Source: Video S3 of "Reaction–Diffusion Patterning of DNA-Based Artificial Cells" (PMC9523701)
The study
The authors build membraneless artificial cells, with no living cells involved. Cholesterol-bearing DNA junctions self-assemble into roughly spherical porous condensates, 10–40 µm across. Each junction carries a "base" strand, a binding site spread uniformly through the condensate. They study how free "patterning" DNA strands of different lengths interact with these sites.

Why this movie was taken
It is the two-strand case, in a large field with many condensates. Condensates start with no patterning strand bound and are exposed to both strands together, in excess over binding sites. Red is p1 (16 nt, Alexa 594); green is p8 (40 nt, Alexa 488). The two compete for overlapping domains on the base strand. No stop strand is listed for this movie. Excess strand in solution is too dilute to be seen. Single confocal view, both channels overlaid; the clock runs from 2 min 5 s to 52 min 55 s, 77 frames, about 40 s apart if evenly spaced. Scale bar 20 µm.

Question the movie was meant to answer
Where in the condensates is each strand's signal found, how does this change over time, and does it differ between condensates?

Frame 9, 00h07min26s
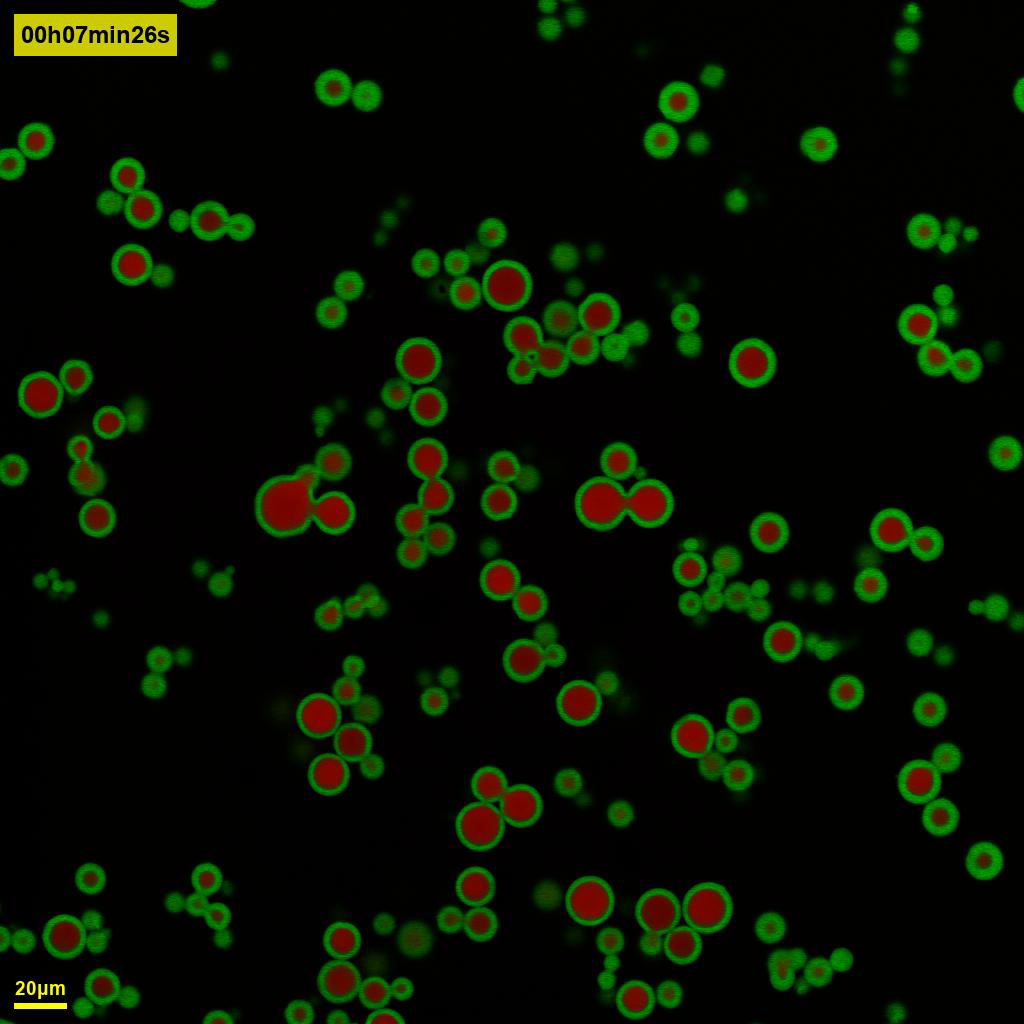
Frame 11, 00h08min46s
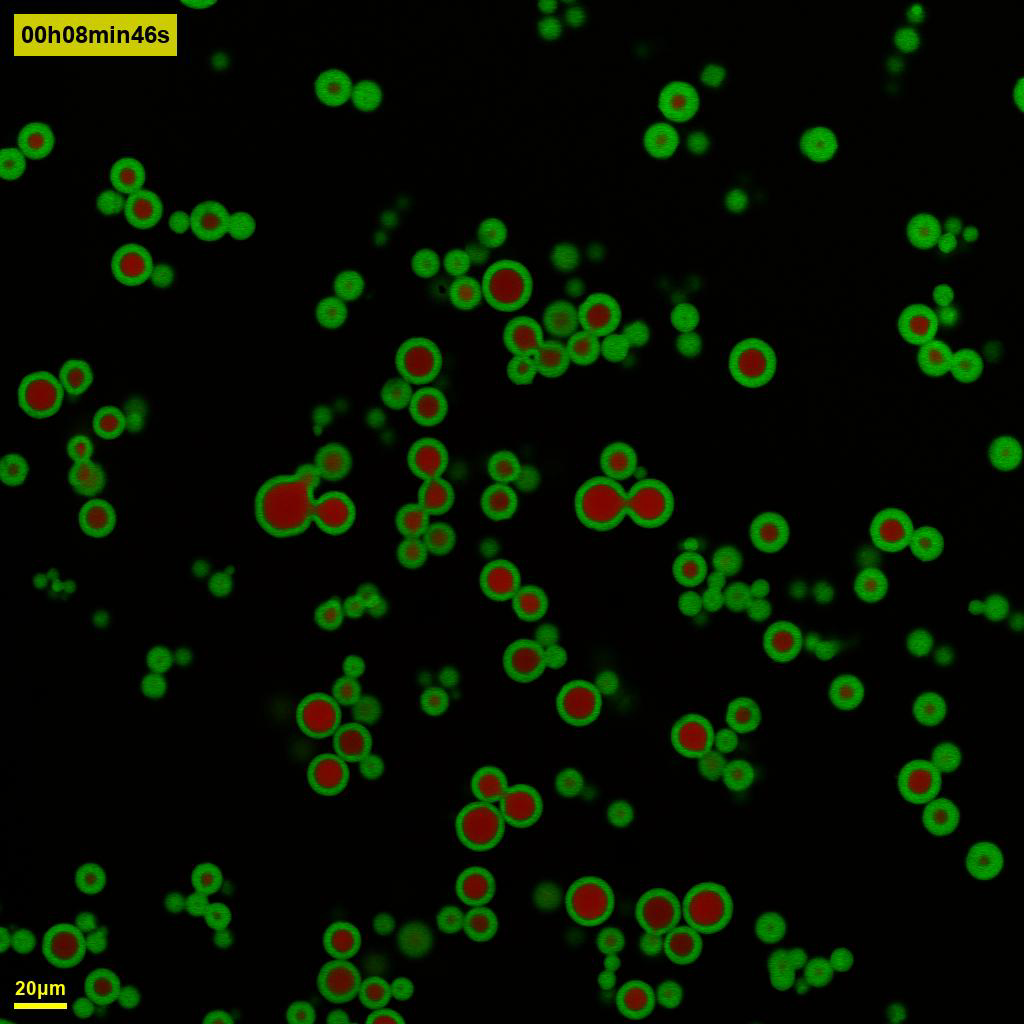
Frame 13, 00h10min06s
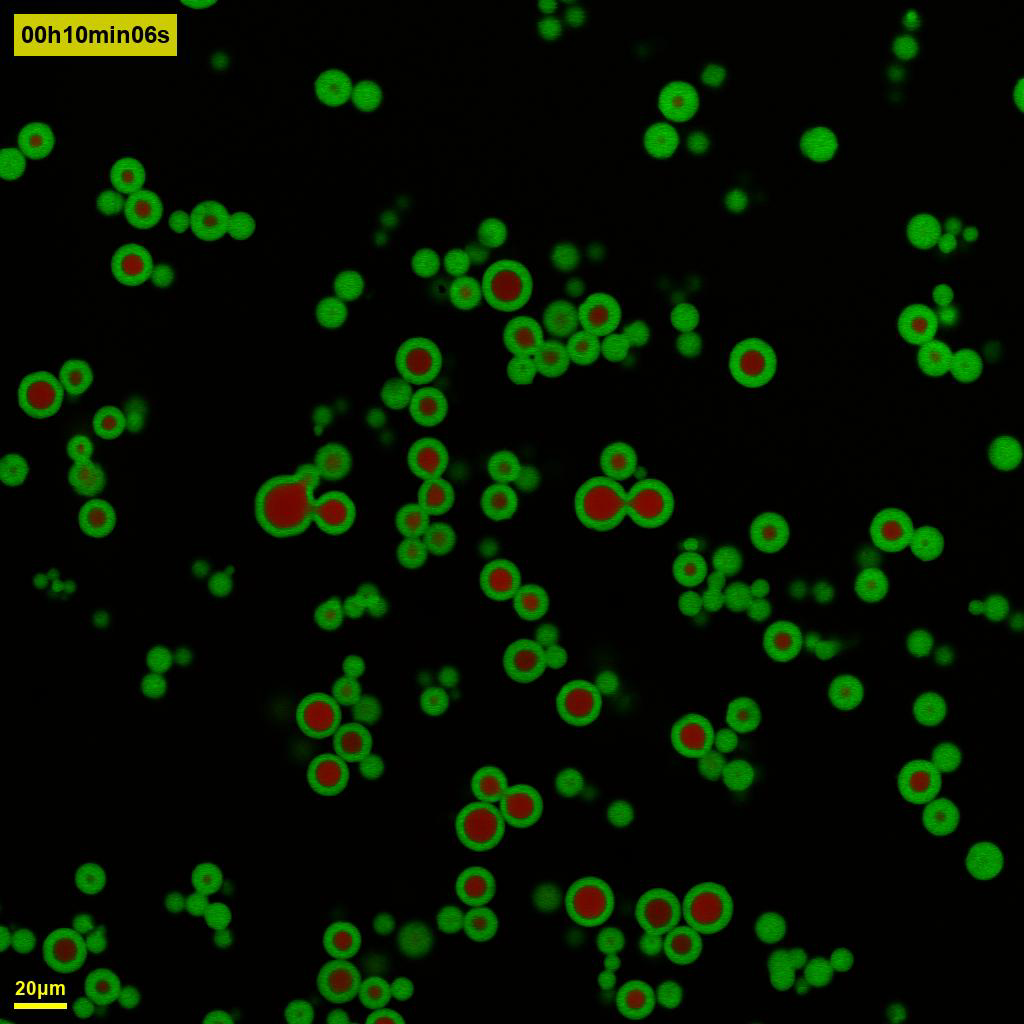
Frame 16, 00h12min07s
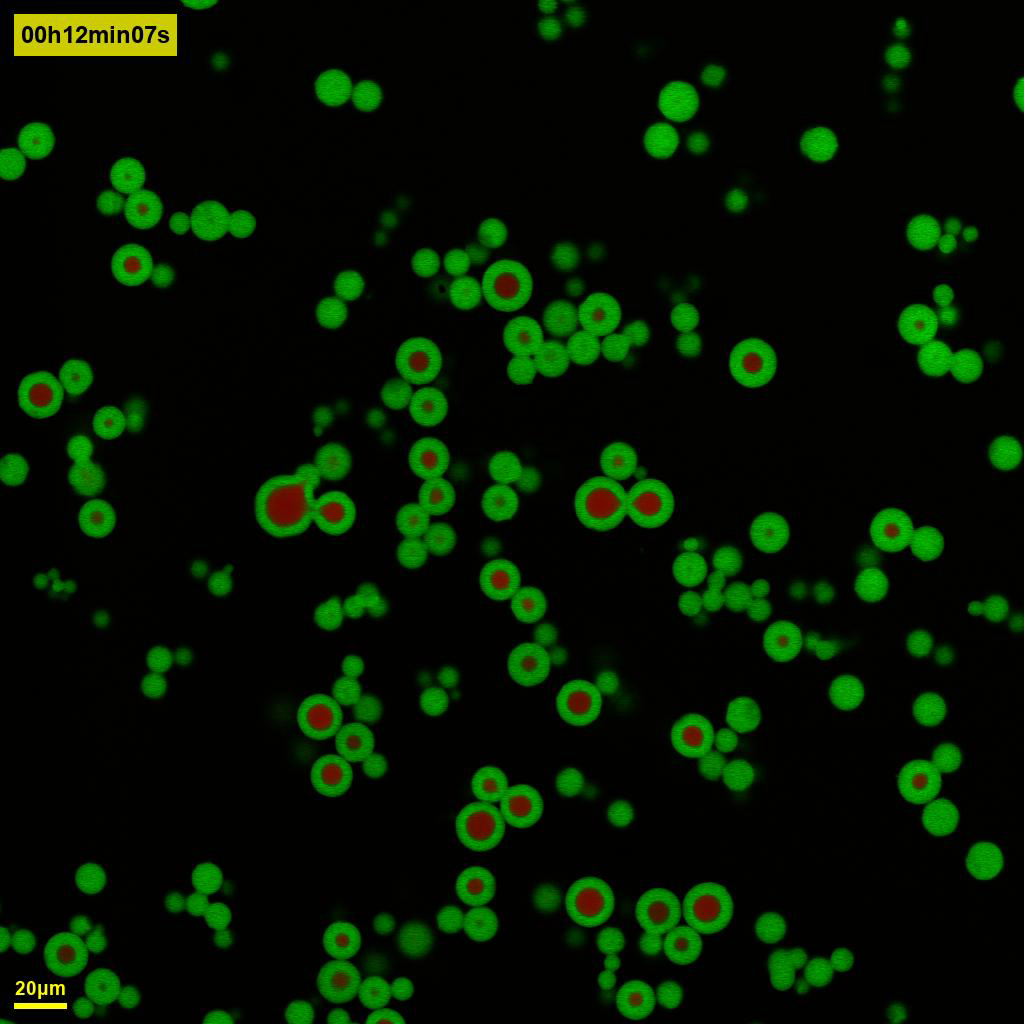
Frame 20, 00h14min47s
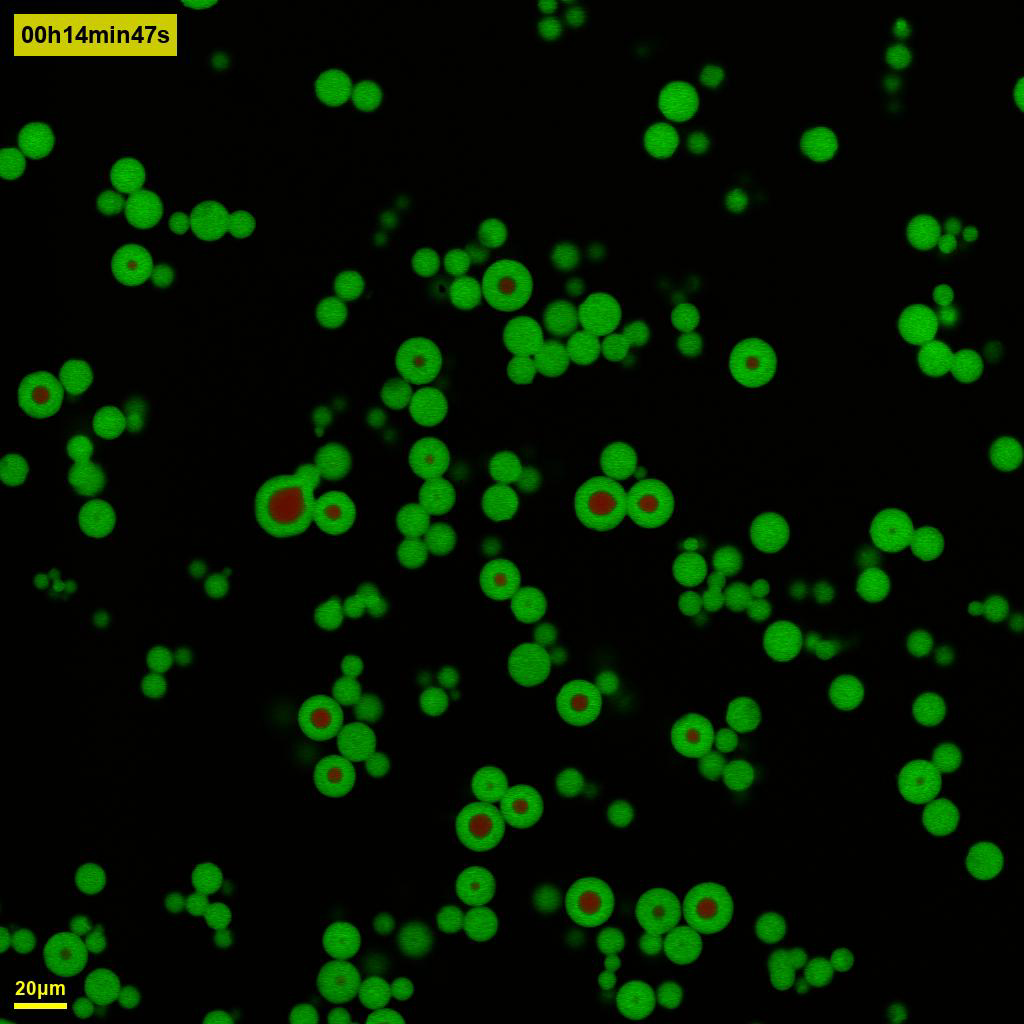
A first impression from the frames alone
Dimmer condensates seem to convert to p8 earlier than brighter neighbours of similar size. Seen: these condensates carry weaker p1 signal in their cores at about 7-9 min and weaker p8 signal at the plateau, yet have sharp edges. By 12-15 min their p1 cores are small, faint or gone, while nearby condensates of roughly similar apparent size still hold clear cores. Inference: they may contain fewer accessible base strands per volume. A capture-limited front should move faster where there are fewer sites to convert, so site density would be a third source of timing differences, besides radius and supply, that the notes do not include. The main alternative is that these are cut away from their equators, which makes cores look smaller and could dim the signal.

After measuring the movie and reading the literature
Dimmer DNA condensates convert to p8 sooner
In one movie of DNA-based artificial cells, sharply focused particles that hold about 10% less green label finish swapping the short strand for the long one about 10% sooner than similar-sized neighbours, as if they had fewer binding sites to fill, but one optical slice and a repeat in only one of three other movies leave that cause unproven.

The tests that would prove the cause (z-stacks, an independent measure of site density, varying the base-strand fraction) cannot be run on this movie. What follows establishes a correlation and weighs its causes.

The first reader noticed that three sharp but dim condensates lose their p1 core before brighter neighbours. All three do. Their p8 plateaus are 141, 133 and 132, against 153-161 in comparison condensates, and they lose half their central p1 at 14.6, 13.1 and 13.2 min against 16.2-18.4 min (visible). Some neighbours are larger, but same-radius pairs show it too: 83 against 133, and 112 against 51.

It is a trend in this field. Among 57 sharp condensates, after allowing for radius and position, brightness and conversion time correlate at r=0.84 with a log slope of 1.03+-0.09. The dimmer member was earlier in 19 of 21 local pairs differing by more than 7%. Comparing whole profiles in 17 local same-size pairs gave slope 1.09, 95% interval 0.71-1.44. Without field correction r is only 0.30, and a second pipeline gave steeper slopes of 1.4-1.8.

Why? A front that must fill every site should take time in proportion to site number; a slope near one fits that. The main rival is that dim condensates are cut off their equators. Yet sharp dim condensates have crisper edges than bright ones, and replaying an equal-sized bright condensate faster fitted better than slicing a larger one in 12 of 14, while for visibly blurred controls slicing won 8 of 8. One of the two exceptions is the named bottom-row condensate, 112, which prefers slicing in every version; 147 could not be tested. So only one of the three original examples clearly supports the reader's reading.

More counts against it. p1 falls about twice as steeply as p8, which simple density does not predict. The template test cannot tell site density from strand supply. And it repeats, partly, in one of three other movies: S5 shows the same sign (r=0.49, n=31), in-focus S1 condensates (r=-0.29, n=17) and S7 do not.

The source paper does not report the link. It gives every condensate the same site concentration, normalises every map to its own maximum, and shows wide spread in fitted rates. Figs 1-3, S1, S5, S9 and S11 do not plot it. Capture slowing a front is already in its equations, so this is a new case of a known kind. The nearest other opened paper, PMC12373509, varies invader concentration and Mg instead. The authors' z-stacks could decide it.

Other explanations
1. Slice away from the equator: about 25% as the main cause, and the better fit for #112. For: h about 4 um gives early in-plane loss; 2 of 14 template fits prefer it. Against: 12 of 14 do not; edges are sharp; core amplitude at 4 um is unrelated to brightness (r=0.03); partial r given edge width and flatness is 0.72. Not excluded: with a thin optical section (about 1 um sigma) an off-plane edge is also about 1.25 um (simulation), though refraction would then have to cause the dimming. The touching-gap test was uninformative.
2. Supply, contact or position: about 10%. Position matters strongly (r 0.30 to 0.80 on correction), but local pairs and crowding keep r=0.80. Supply alone does not lower plateau p8 or p1.
3. Shape or refractive-index optics: about 12%. The paper names index mismatch, absorption and non-spherical shape as sources of misfit, and SI Fig. S1 shows some condensates with refractile features or overlapping neighbours. Untestable in one plane; the unexplained p1 steepness could belong here.
4. Bleaching, threshold or display artefact: about 3%.

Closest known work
Nearest, opened: PMC9523701 (the source). Same: its equations contain the site concentration b0, so more sites means a slower front. Differs: one b0 for all condensates, no brightness-timing comparison.
PMC12373509 (Ballistic diffusion fronts in biomolecular condensates, 2025; opened by passage search). Same: recognition-driven fronts in DNA condensates, front velocity measured. Differs: swelling polymer condensates; invader concentration (simulated v ~ c^0.5, reflected in experiment) and Mg are varied; the passages read do not relate natural condensate-to-condensate site density to timing.
PMC8895951 (binding-site barrier, trastuzumab; search abstract only, a check, not opened). Same principle: binding slows penetration. Different material.
That capture sites slow a saturating front is established knowledge. What is left as new: only that, within one batch and one movie, plateau brightness predicts conversion time at fixed size. Six searches returned no such report.

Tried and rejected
- Threshold bias: removed by normalising to each condensate's own p1 peak. Drift and saturation: none.
- Touching-gap test of equatorial position: scatter too large.
- Shrinking-core fits with free density or free height: did not discriminate; replaced by the template test with blurred controls.
- Haze under the core: no relation to brightness (r=0.03).
- Early front depth: weak (r=-0.27, slope -0.38+-0.18).
- First S1/S5/S7 run returned nothing; second filtered to 5-8 condensates; third used looser edge cut-offs chosen afterwards, so S5 is exploratory.
- S1 r=0.94 rejected as support because it rests on two blurred condensates.
- An analysis crash was repaired in a check.

